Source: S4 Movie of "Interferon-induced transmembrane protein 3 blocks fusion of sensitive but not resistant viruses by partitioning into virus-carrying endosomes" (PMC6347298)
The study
The authors track single fluorescent virus particles in living human lung A549 cells, with or without the interferon-induced protein IFITM3, to ask where and whether the particles fuse with cell membranes.

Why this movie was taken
It is a control example of the single-virus fusion assay, in A549 cells carrying only the empty vector. The particle is an HIV-1 core with influenza A/WSN/33 HA and NA on its surface (IAVpp). It carries mCherry (red), free inside the virus and able to leave through a fusion pore, and YFP-Vpr (shown green), bound to the viral core; overlap looks yellow. The cell itself is not labelled. Particles were bound in the cold and entry was started by adding warm buffer. Images were taken about every 6 s for up to 2 h; this is a small cropped field. The printed clock runs from about 18:37 to 34:01 (min:s). Part of the movie is slowed to 0.2x, and the authors may add a white arrow. Scale bar 2.2 µm.

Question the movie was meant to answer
How do the position and the red and green signals of a single particle behave over time, and does it show signs of fusion?

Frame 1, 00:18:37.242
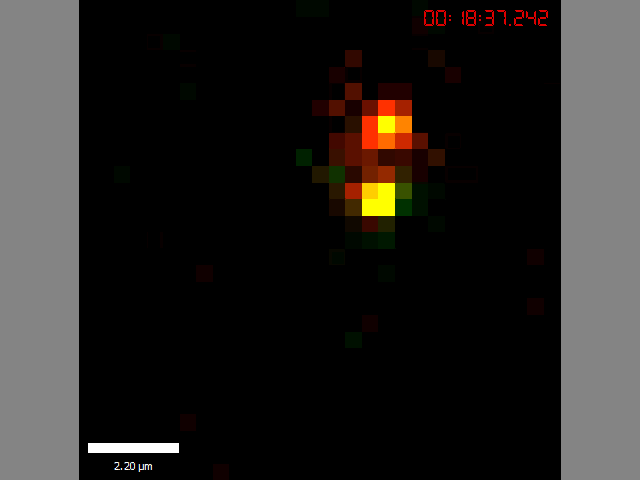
Each influenza-pseudotyped particle is an HIV-1 core in an envelope carrying HA and NA. HA binds sialic acid on the A549 cell, the cell takes the particle up by endocytosis, and motors carry the vesicle along the cytoskeleton while it acidifies. From other work, a pH near 5 refolds HA, which first merges the outer membrane leaflets (hemifusion) and then opens a pore. The two labels test that last step: free mCherry should escape through the pore and dilute in the cytosol, while YFP-Vpr stays on the core. Without added IFITM3, this vector cell shows the baseline for entry.

At 18:37 at least one particle seems not to have fused: a compact punctum holds strong mCherry and YFP-Vpr together, so its contents are still enclosed. A second punctum about 2 µm away is dominated by mCherry, with YFP-Vpr mainly at its centre. It may be another particle with less Vpr, or one whose YFP is partly quenched by acid; one frame cannot decide. Weak mCherry signal around both could be out-of-focus or cellular fluorescence, and does not itself show release. The puncta probably sit in endosomes, given the time, but the unlabelled cell leaves their compartment, and whether they share one, unknown.

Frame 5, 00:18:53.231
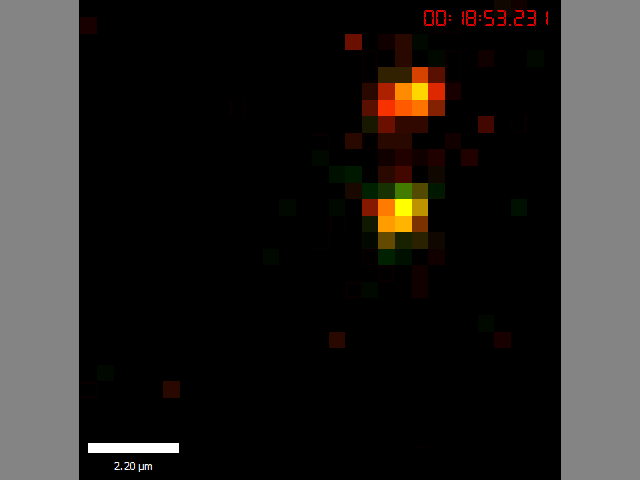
The two particles are moving apart with their contents still enclosed, so they are most likely in separate carriers and neither shows signs of fusion. Their spacing grows from just under 2 µm to nearly 3 µm in 16 s, mostly in one step between 18:41 and 18:45 and another at the end, as the mCherry-rich particle moves away. This argues against the shared compartment left open earlier, unless a large or tubular endosome holds both. Short, halting steps would fit endosomes switching between motor pulling and pauses, but they are too brief to name a motor. In the last step both also shift the same way by about 0.4 µm, which could be movement of the cell or stage.

Each particle keeps mCherry together with YFP-Vpr. Their balance flickers from frame to frame, but there is no lasting mCherry loss that would report a pore. The weak mCherry between them thins as they separate, consistent with overlapping blur rather than released protein.

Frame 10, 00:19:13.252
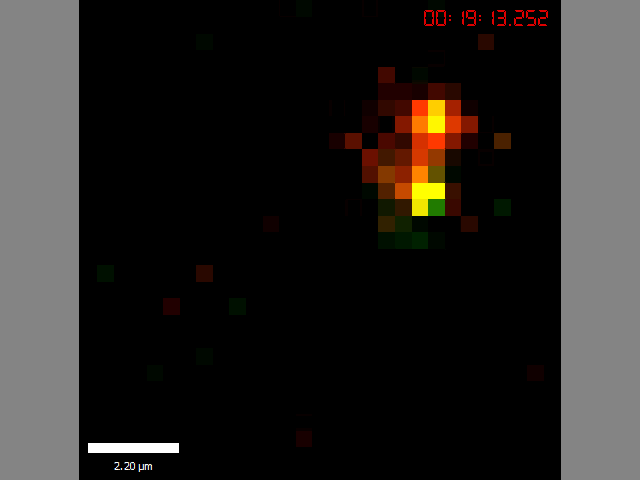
The two particles come back together with their contents still enclosed, so the separation in the last note was one swing of a back-and-forth movement. Their spacing falls from about 2.7 to 1.8 µm by 19:01, reopens to about 2.5 µm at 19:05, then closes to about 1.8 µm again. That weakens my argument for separate carriers: two endosomes jostling on nearby tracks, or one deformable compartment holding both, would fit. Reversals within 4 s could come from opposing motors or from local, tethered jiggling; the unlabelled cytoskeleton leaves this open.

Neither particle shows a fusion pore, because both keep mCherry with YFP-Vpr throughout. YFP-Vpr persists at the centre of the mCherry-rich punctum, supporting a second particle with its own core. The mCherry bridge mostly strengthens as the particles approach, which favours optical overlap over release. Small offsets between the labels at the Vpr-rich particle's edge shift between frames, so they do not report mCherry loss.

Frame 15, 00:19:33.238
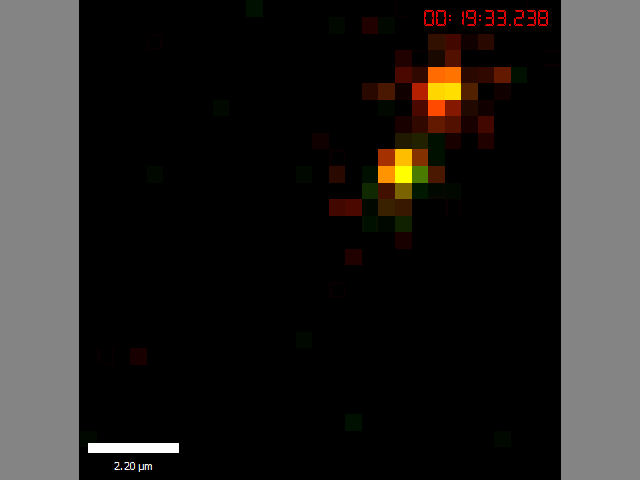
The two particles swing together and apart again, and neither opens a detectable pore. Their spacing shrinks from about 1.8 to 1.2-1.3 µm at 19:17-19:21, then jumps to just over 2 µm by 19:25 and stays near there. The mCherry-rich particle makes most of this separating step and continues sideways, while the Vpr-rich one makes its own side step only at the end. Such unequal timing modestly favours separate endosomes, perhaps jostling on nearby tracks, though one deformable compartment remains possible.

Two centres stay resolvable even at closest approach, so the particles do not visibly merge. Both keep mCherry with YFP-Vpr, and the weak mCherry between them fades as they part, again fitting optical overlap. I earlier called the label offset in the Vpr-rich particle shifting; here excess YFP-Vpr mostly stays on the same side. Imperfect channel alignment or an off-centre core could explain that, whereas release should deplete mCherry across the whole particle.

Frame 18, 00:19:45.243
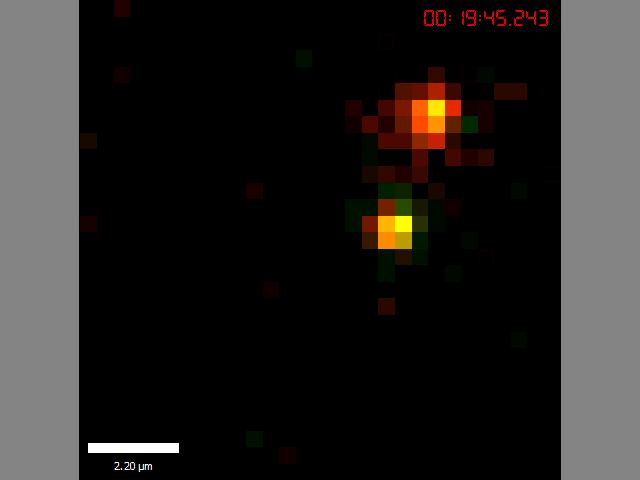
The Vpr-rich particle makes a fast run while its neighbour barely moves, the best evidence so far that they ride in separate endosomes. It travels about 1.5 µm away by 19:37, at least 0.35 µm/s, then stays nearly in place; the mCherry-rich particle shifts only about 0.2-0.3 µm in that step. A stage or whole-cell shift would move both equally. Spacing peaks near 3.4 µm, the widest yet, so a shared compartment would now have to stretch greatly. A brief motor-driven pull followed by a pause would fit this speed, but the motor and the direction relative to the nucleus are unknown. The mCherry-rich particle then drifts about 0.4 µm toward it, leaving them roughly 3 µm apart.

Neither particle shows fusion. After the run, the Vpr-rich particle's mCherry looks weaker on its YFP-heavy side, but both labels are strong again at 19:45; escape through a pore should leave a lasting loss.

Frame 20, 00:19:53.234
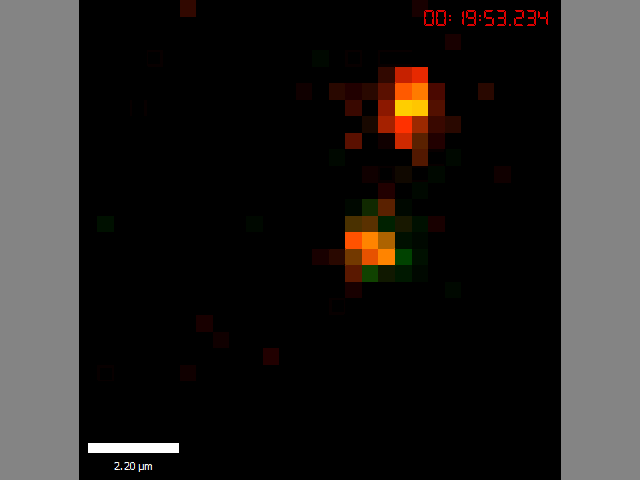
The Vpr-rich particle moves away again in its own step while both particles keep their contents, which strengthens the case for separate endosomes. Up to 19:49 both only jiggle by a few tenths of a micrometre. By 19:53 the Vpr-rich particle has moved about 0.9 µm, whereas its neighbour shifts about 0.3 µm, and their spacing reaches roughly 3.5 µm, slightly beyond the earlier peak. A second halting step fits short motor pulls between pauses, though passive drag by nearby organelles is possible.

The Vpr-rich particle's YFP-Vpr, strong at 19:49, is much weaker at 19:53 while mCherry persists. This is the reverse of a fusion signature, in which mCherry would fall and YFP-Vpr remain. Acid reaching the virus interior could dim YFP, but a focus change or flicker could too, so only a lasting loss would suggest acidification. The mCherry-rich particle looks elongated but keeps YFP-Vpr at its centre, with no sign of release.

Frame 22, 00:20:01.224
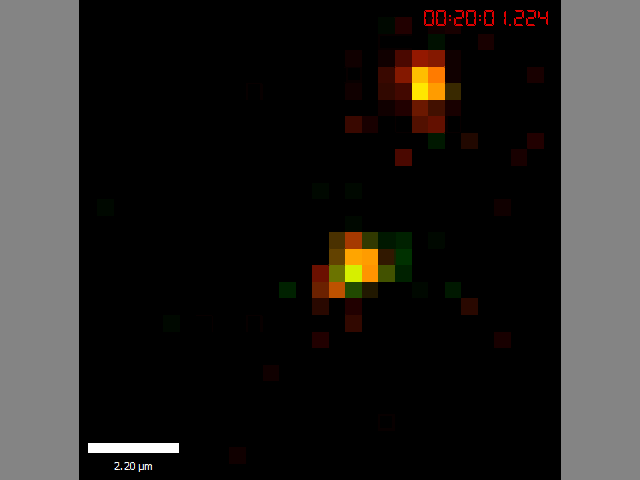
The two particles pull away from each other in opposite directions with their contents still enclosed. Each moves about 0.4 µm by 19:57 and another 0.3 µm by 20:01, widening the spacing from roughly 3.5 to 4.7 µm. Stage or whole-cell drift cannot produce opposite movements, and one shared compartment would have to stretch further still, so separate endosomes are now the better reading. At about 0.1 µm/s these steps are slower than the earlier fast run, and could reflect short motor pulls or drag from nearby organelles.

The Vpr-rich particle regains strong YFP-Vpr by 19:57, so its dip at 19:53 was flicker or focus change rather than lasting acid quenching. The mCherry-rich particle becomes more compact, with weaker surrounding mCherry and relatively more YFP-Vpr at 20:01, but its centre keeps strong mCherry. That probably reflects a change of orientation or focus; a pore would be supported only if the mCherry loss deepened and persisted while YFP-Vpr remained.

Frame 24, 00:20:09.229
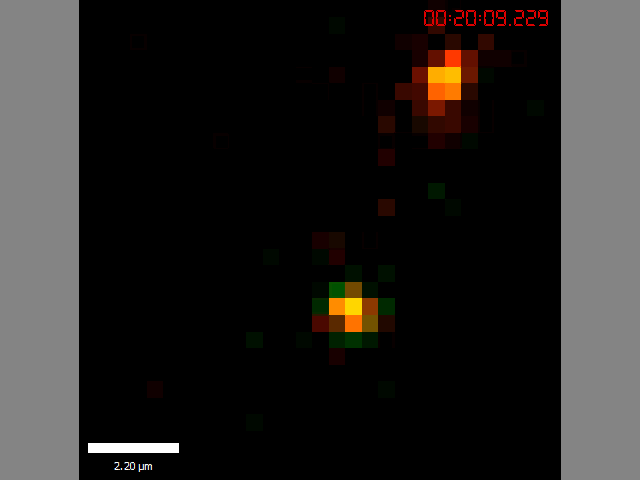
The two particles keep moving apart without either opening a detectable pore, and their spacing grows from about 4.7 to 6 µm. By 20:05 both have shifted the same way, the Vpr-rich particle by about 0.7 µm and its neighbour by about 0.5 µm, so part of this step may be cell or stage movement. By 20:09 the mCherry-rich particle has reversed by about 0.6 µm while the Vpr-rich one continues another 0.4 µm in its original direction. Drift cannot explain that opposite motion, so separate endosomes remain the better reading. The reversal could reflect opposing motors or elastic recoil of a tethered vesicle.

The mCherry-rich particle regains strong mCherry at 20:05 and keeps it at 20:09, so its weaker surrounding signal at 20:01 was not the start of release. The Vpr-rich particle shows relatively more YFP-Vpr at 20:05, then its mCherry dominates again by 20:09. Such recovery fits focus or particle-orientation flicker, since mCherry lost through a pore should not return.

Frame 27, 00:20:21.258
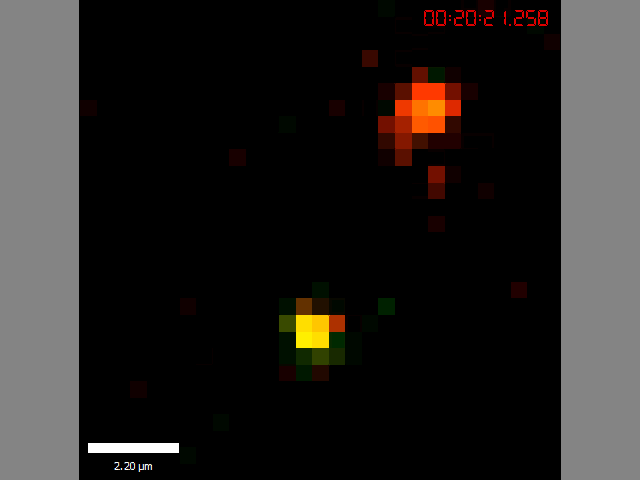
The two particles stop separating and drift broadly together, with no sign that either has fused. Their spacing peaks near 6.3 µm at 20:17 and returns to about 6 µm by 20:21. The Vpr-rich particle ends about 1 µm from its starting point, making its largest step first and then slowing. Its neighbour moves about 0.8 µm overall, in a less direct path. Cell or stage movement could supply part of this shared drift, but the unequal step sizes still fit separate endosomes.

The Vpr-rich particle brightens in YFP-Vpr and keeps strong mCherry, so its contents appear enclosed. The mCherry-rich particle loses some YFP-Vpr signal between 20:13 and 20:21 while its mCherry stays strong, the reverse of the pore signature. Acidification inside the virus could dim YFP this way, but earlier dips recovered, so flicker or focus remains as likely. Faint mCherry trailing from it does not report release, because its core keeps its mCherry and freed protein should dilute.

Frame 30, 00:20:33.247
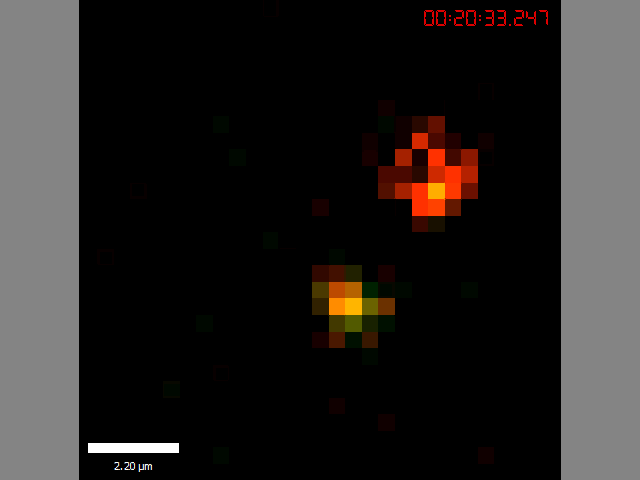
The two particles reverse and close in on each other with no detectable pore, so the long separation was another swing of back-and-forth transport. Their spacing falls from about 6 to 5.3 µm by 20:25, barely changes by 20:29, then drops to about 3.6 µm by 20:33. In that last step the mCherry-rich particle moves about 1.1 µm and the Vpr-rich one about 0.9 µm, largely toward each other, which drift cannot explain. Two endosomes reversing along tracks would fit, though elastic recoil of a shared, stretched compartment is possible.

YFP-Vpr is dimmer in both particles from 20:25 to 20:33 while mCherry stays, the reverse of a pore signature. Because they dim together, a shared focus shift probably contributes. In the mCherry-rich particle the drop noted by 20:21 has not recovered, so acid reaching its interior is now a fair candidate. That particle looks broader and patchy at 20:33, perhaps blurred by its fast step. It has long looked wider than a single virus image should, so it may be a cluster or an mCherry-containing endosome. Its mCherry stays local and strong rather than diluting into the cytosol.

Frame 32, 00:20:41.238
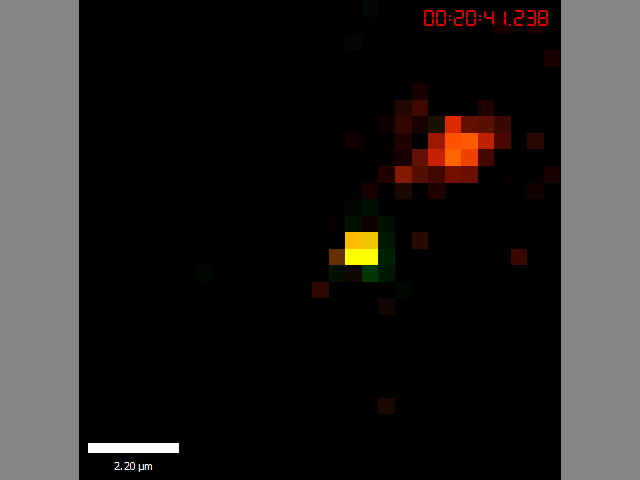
The Vpr-rich particle makes another short run toward its neighbour, with no sign that either particle has fused. It moves about 1 µm by 20:37, while the mCherry-rich particle shifts only about 0.3 µm, narrowing their spacing from about 3.6 to 2.9 µm. By 20:41 both move in a similar direction, the mCherry-rich one farther, and the gap reopens to about 3.4 µm. Drift may contribute to this second step but not to the unequal first one, which fits separate endosomes with intermittent motor pulls.

The two particles now part in their YFP-Vpr signal. The Vpr-rich one regains bright YFP-Vpr, so its dimming did not last. The mCherry-rich one falls to about a third below its level before 20:17, with mCherry unchanged, so a focus shift shared by the whole field no longer explains its loss. Acidification of its interior would do this, and HIV-core particles that fail to fuse often lose YFP-Vpr slowly as endosomes acidify (PMC3739801); its own change of depth remains possible. The mCherry-rich particle also becomes more compact, then elongates toward its neighbour. A tubular carrier or blur could produce that tail; its bright centre still holds mCherry, so no release is reported.

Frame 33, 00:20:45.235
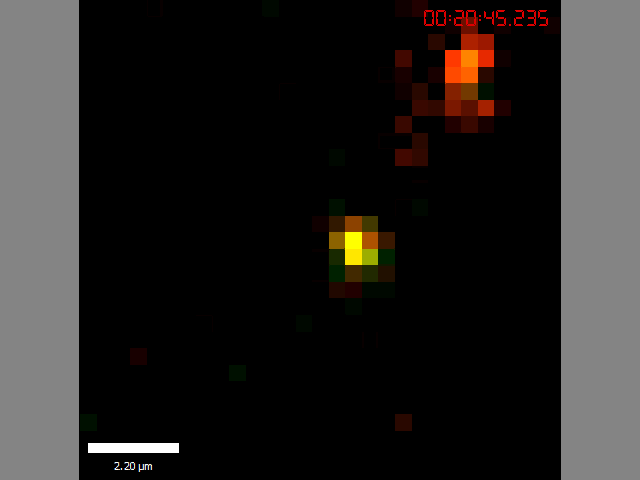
The mCherry-rich particle makes the fastest run so far, now as the mover while its neighbour stays nearly still. It travels about 2 µm in 4 s, at least 0.5 µm/s, whereas the Vpr-rich particle shifts only 0.1-0.2 µm, so their spacing widens from about 3.4 to 5.2 µm. This mirrors the Vpr-rich particle's solo run near 19:37 and strengthens the case for separate endosomes. The speed fits microtubule motors, but the track and motor remain unseen.

The running particle stretches along its direction of travel, with weaker mCherry trailing behind its bright front. The tail that pointed toward its neighbour at 20:41 has not persisted as a link between the two. Motion blur, a tubular carrier or a loose cluster could explain the trailing signal. Its front keeps strong mCherry and some YFP-Vpr, so it shows no release. The Vpr-rich particle looks slightly broader, but both labels remain strong at its centre, so no pore is detectable there either.

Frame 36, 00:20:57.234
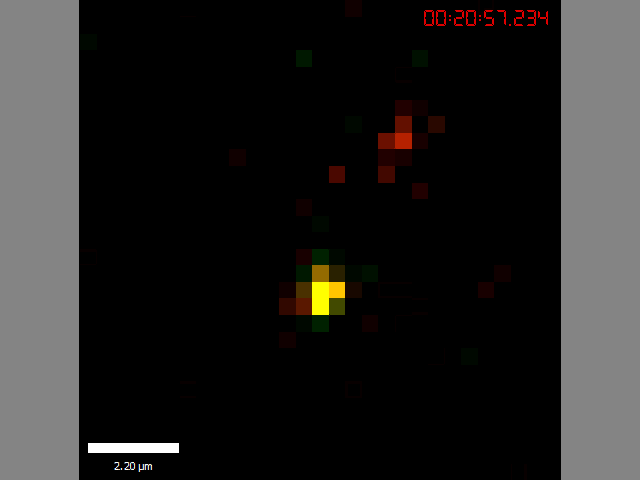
The mCherry-rich particle keeps running away from its neighbour, covering another 1.3 µm or so to the edge of the field by 20:49, still bright, and is outside the view by 20:53. Its disappearance is therefore exit by transport, not mCherry release through a pore.

A small, weak mCherry structure without clear YFP-Vpr stays behind. It coexists with the departing particle at 20:49, nearly fades at 20:53 and is visible again at 20:57, shifting only a few tenths of a micrometre per step. At least part of the trailing signal I offered as blur at 20:45 was thus probably a separate structure: a dim particle lacking Vpr, an endosome holding mCherry, or a piece shed from a tubular carrier. Released cytosolic mCherry should disperse instead.

The Vpr-rich particle moves about 1.4 µm overall, mostly between 20:49 and 20:53. It keeps strong mCherry and YFP-Vpr together, so its contents remain enclosed.

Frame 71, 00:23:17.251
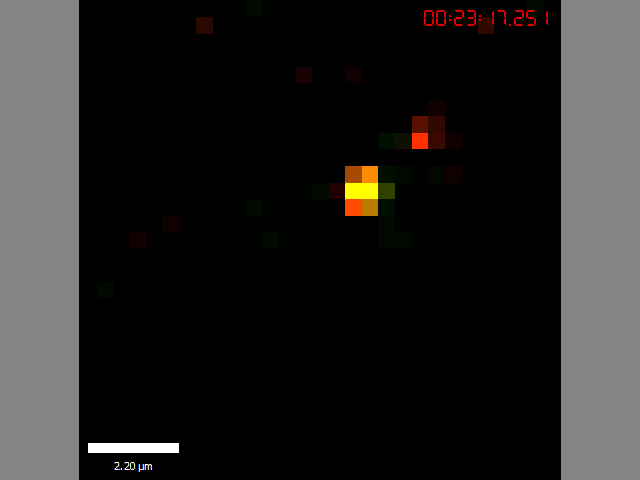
The Vpr-rich particle's carrier keeps wandering back and forth and twice meets the small mCherry structure, yet after more than two further minutes its contents are still enclosed. It moves about 2 µm toward the structure by 21:21, retreats roughly 1 µm by 22:05, then advances again. Their spacing goes from about 4.2 µm to 3.2, back to 4, then to 2 µm. At 22:17 and 22:37 the two signals touch, about 1 µm apart, and part again within one frame (about 4 s). The structure makes part of these approaches itself, swinging by up to about 1.5 µm. Two endosomes brushing past each other, perhaps on shared or neighbouring tracks, would fit; overlap in depth or a short mCherry-filled tubule reaching toward the particle could look the same.

The particle keeps strong mCherry with YFP-Vpr throughout, so no pore is detectable. Small label offsets at its edge come and go without mCherry loss.

The small structure keeps its mCherry without clear YFP-Vpr after both contacts, so neither visibly transferred core label. It looks brighter from 22:49, perhaps through focus. Its persistence supports a separate Vpr-poor particle or mCherry-holding endosome rather than released cytosolic protein.

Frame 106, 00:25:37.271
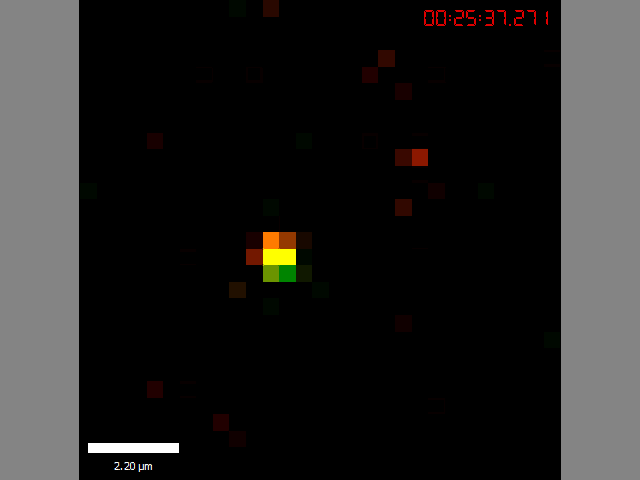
The particle's carrier repeatedly meets the small mCherry structure, stays against it for much of a minute and then leaves, still without a detectable fusion pore. Until 25:13 the Vpr-rich particle stays within about 1 µm of where it was at 23:17, and single jumps of 1.0-1.3 µm at 23:29 and 23:45 bring it close to the structure. The structure then drifts in as well: the signals touch in most frames from 23:49 to 24:41, become hard to separate from 24:29 to 24:45, and are distinct again by 24:53, about 1.6 µm apart. Endosomes can dock briefly and part again, which would fit, but overlap in depth cannot be excluded. The two come apart with mCherry and YFP-Vpr still together in the particle and no clear YFP-Vpr in the structure, so they did not merge for good and the core was not transferred.

By 25:37 the particle has moved about 2.4 µm in 24 s, leaving them roughly 4 µm apart. A resumed motor pull is likely, since the structure does not follow.

At 25:37 one edge shows mostly YFP-Vpr, but the centre holds both labels, so this is not release. The small structure dims while it leaves; the weak spot at 25:37 is probably it, though continuity is uncertain.

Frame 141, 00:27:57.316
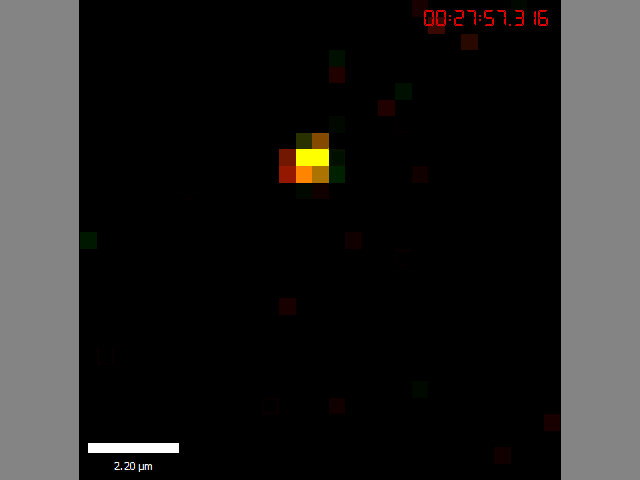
The Vpr-rich particle's carrier changes from restless shuttling to a pause of about 70 s and then moves off, with its contents still enclosed. Until 26:29 it makes repeated steps of 0.7-1.2 µm, including a dart toward the small mCherry structure at 26:17, to about 2.1 µm from it, that is reversed within 12 s. From about 26:37 to 27:49 its steps shrink to roughly 0.3 µm or less, after which it moves about 1 µm in 8 s. Bouts of motor pulling between tethered periods would fit.

The small mCherry structure travels separately and also reverses. Their spacing grows from about 3.1 µm at 26:25 to 5.1 µm at 26:41, falls to 3.7 µm at 26:53 and reaches 5.5 µm at 27:17 as the structure nears the edge of the field, all while the particle barely shifts after 26:37. Stage drift cannot explain that. Its compact, moving signal without clear YFP-Vpr supports an mCherry-holding endosome or Vpr-poor particle; by 27:57 only faint spots remain near that edge, so it probably left.

The YFP-Vpr-heavy edge seen at 25:37 does not persist. Both labels overlap at 27:33 and stay strong at 27:57, so there is still no lasting mCherry loss to report a pore.

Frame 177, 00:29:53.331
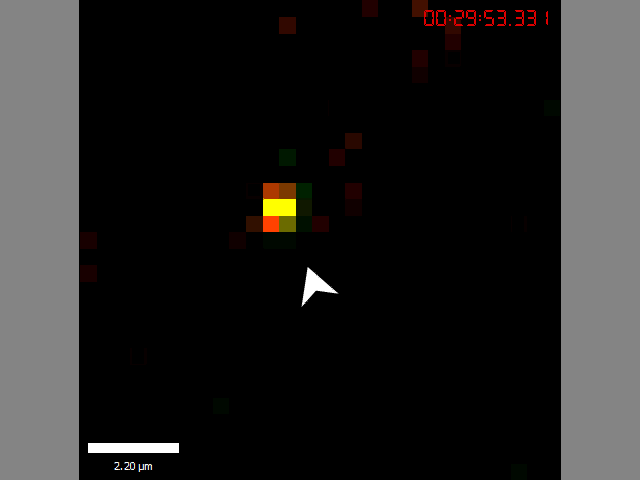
The Vpr-rich particle's carrier makes one more out-and-back trip and then nearly stops, with its contents still enclosed at 29:53. It shifts about 0.5 µm by 28:21, moves roughly 1.5 µm by 28:45, comes most of the way back by 29:09, and from 29:13 stays within about 0.4 µm. Opposing motor pulls followed by tethering would fit, although whole-cell or stage movement can hardly be checked: the only neighbour is a trace of mCherry at the very edge of the field by 29:49, perhaps the small structure coming back.

mCherry looks a little weaker around the centre at 29:33 but is strong again by 29:45, so the dip was flicker or focus change; a pore should leave a lasting loss. The YFP-Vpr-heavy edge changes position and extent while the centre keeps both labels, so it does not report release either.

The authors' arrow, appearing by 29:45, singles out this particle, perhaps ahead of a change. So far the particle has stayed unfused, as far as these labels can detect, for about 11 minutes of recording.

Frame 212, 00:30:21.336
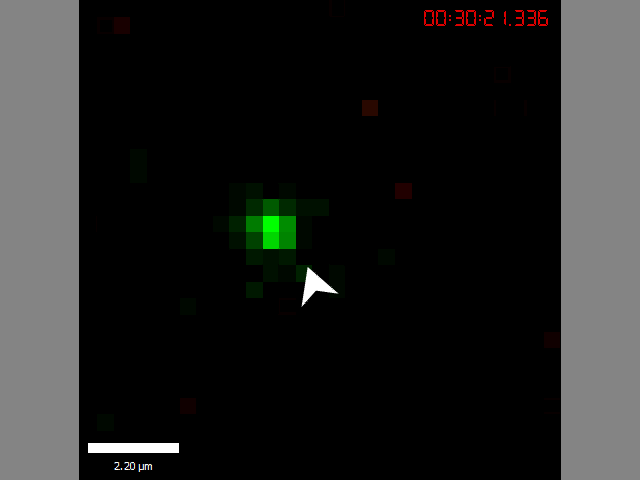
The Vpr-rich particle now shows the signature of full fusion: its mCherry disappears between 30:05 and 30:09, while YFP-Vpr remains bright where the particle was. The likely cause is that HA, triggered by endosomal acid, opened a pore wide enough for mCherry to pass into the cytosol, leaving YFP-Vpr with the core. In the same pairing of pseudovirus and vector cell, mCherry release was not detected once acidification was blocked (PMC3974867). mCherry is still full at 30:05 and at background at 30:09, 30:13 and 30:21, so the pore widened within about 4 s. No cloud of mCherry is visible, as expected if it dilutes into the cell.

YFP-Vpr also brightens by about a third. The rise starts at 30:01, before mCherry leaves, and lasts through 30:21. mCherry does not change at 30:01 or 30:05, which argues against focus. In related HIV-core viruses YFP rises when a pore lets the interior return to cytosolic pH (PMC3739801), so a small pore may have opened seconds before it widened. That stays tentative, because the signal is partly saturated and slightly broader, and other influenza pseudoviruses kept their interior unquenched before fusion (PMC10406333).

A virus broken inside a closed, acidic endosome should leave an mCherry spot and no brighter YFP, so only a leaking endosome remains a serious rival to fusion. The particle stays within about 0.5 µm throughout, so release happened during the pause, not a run.

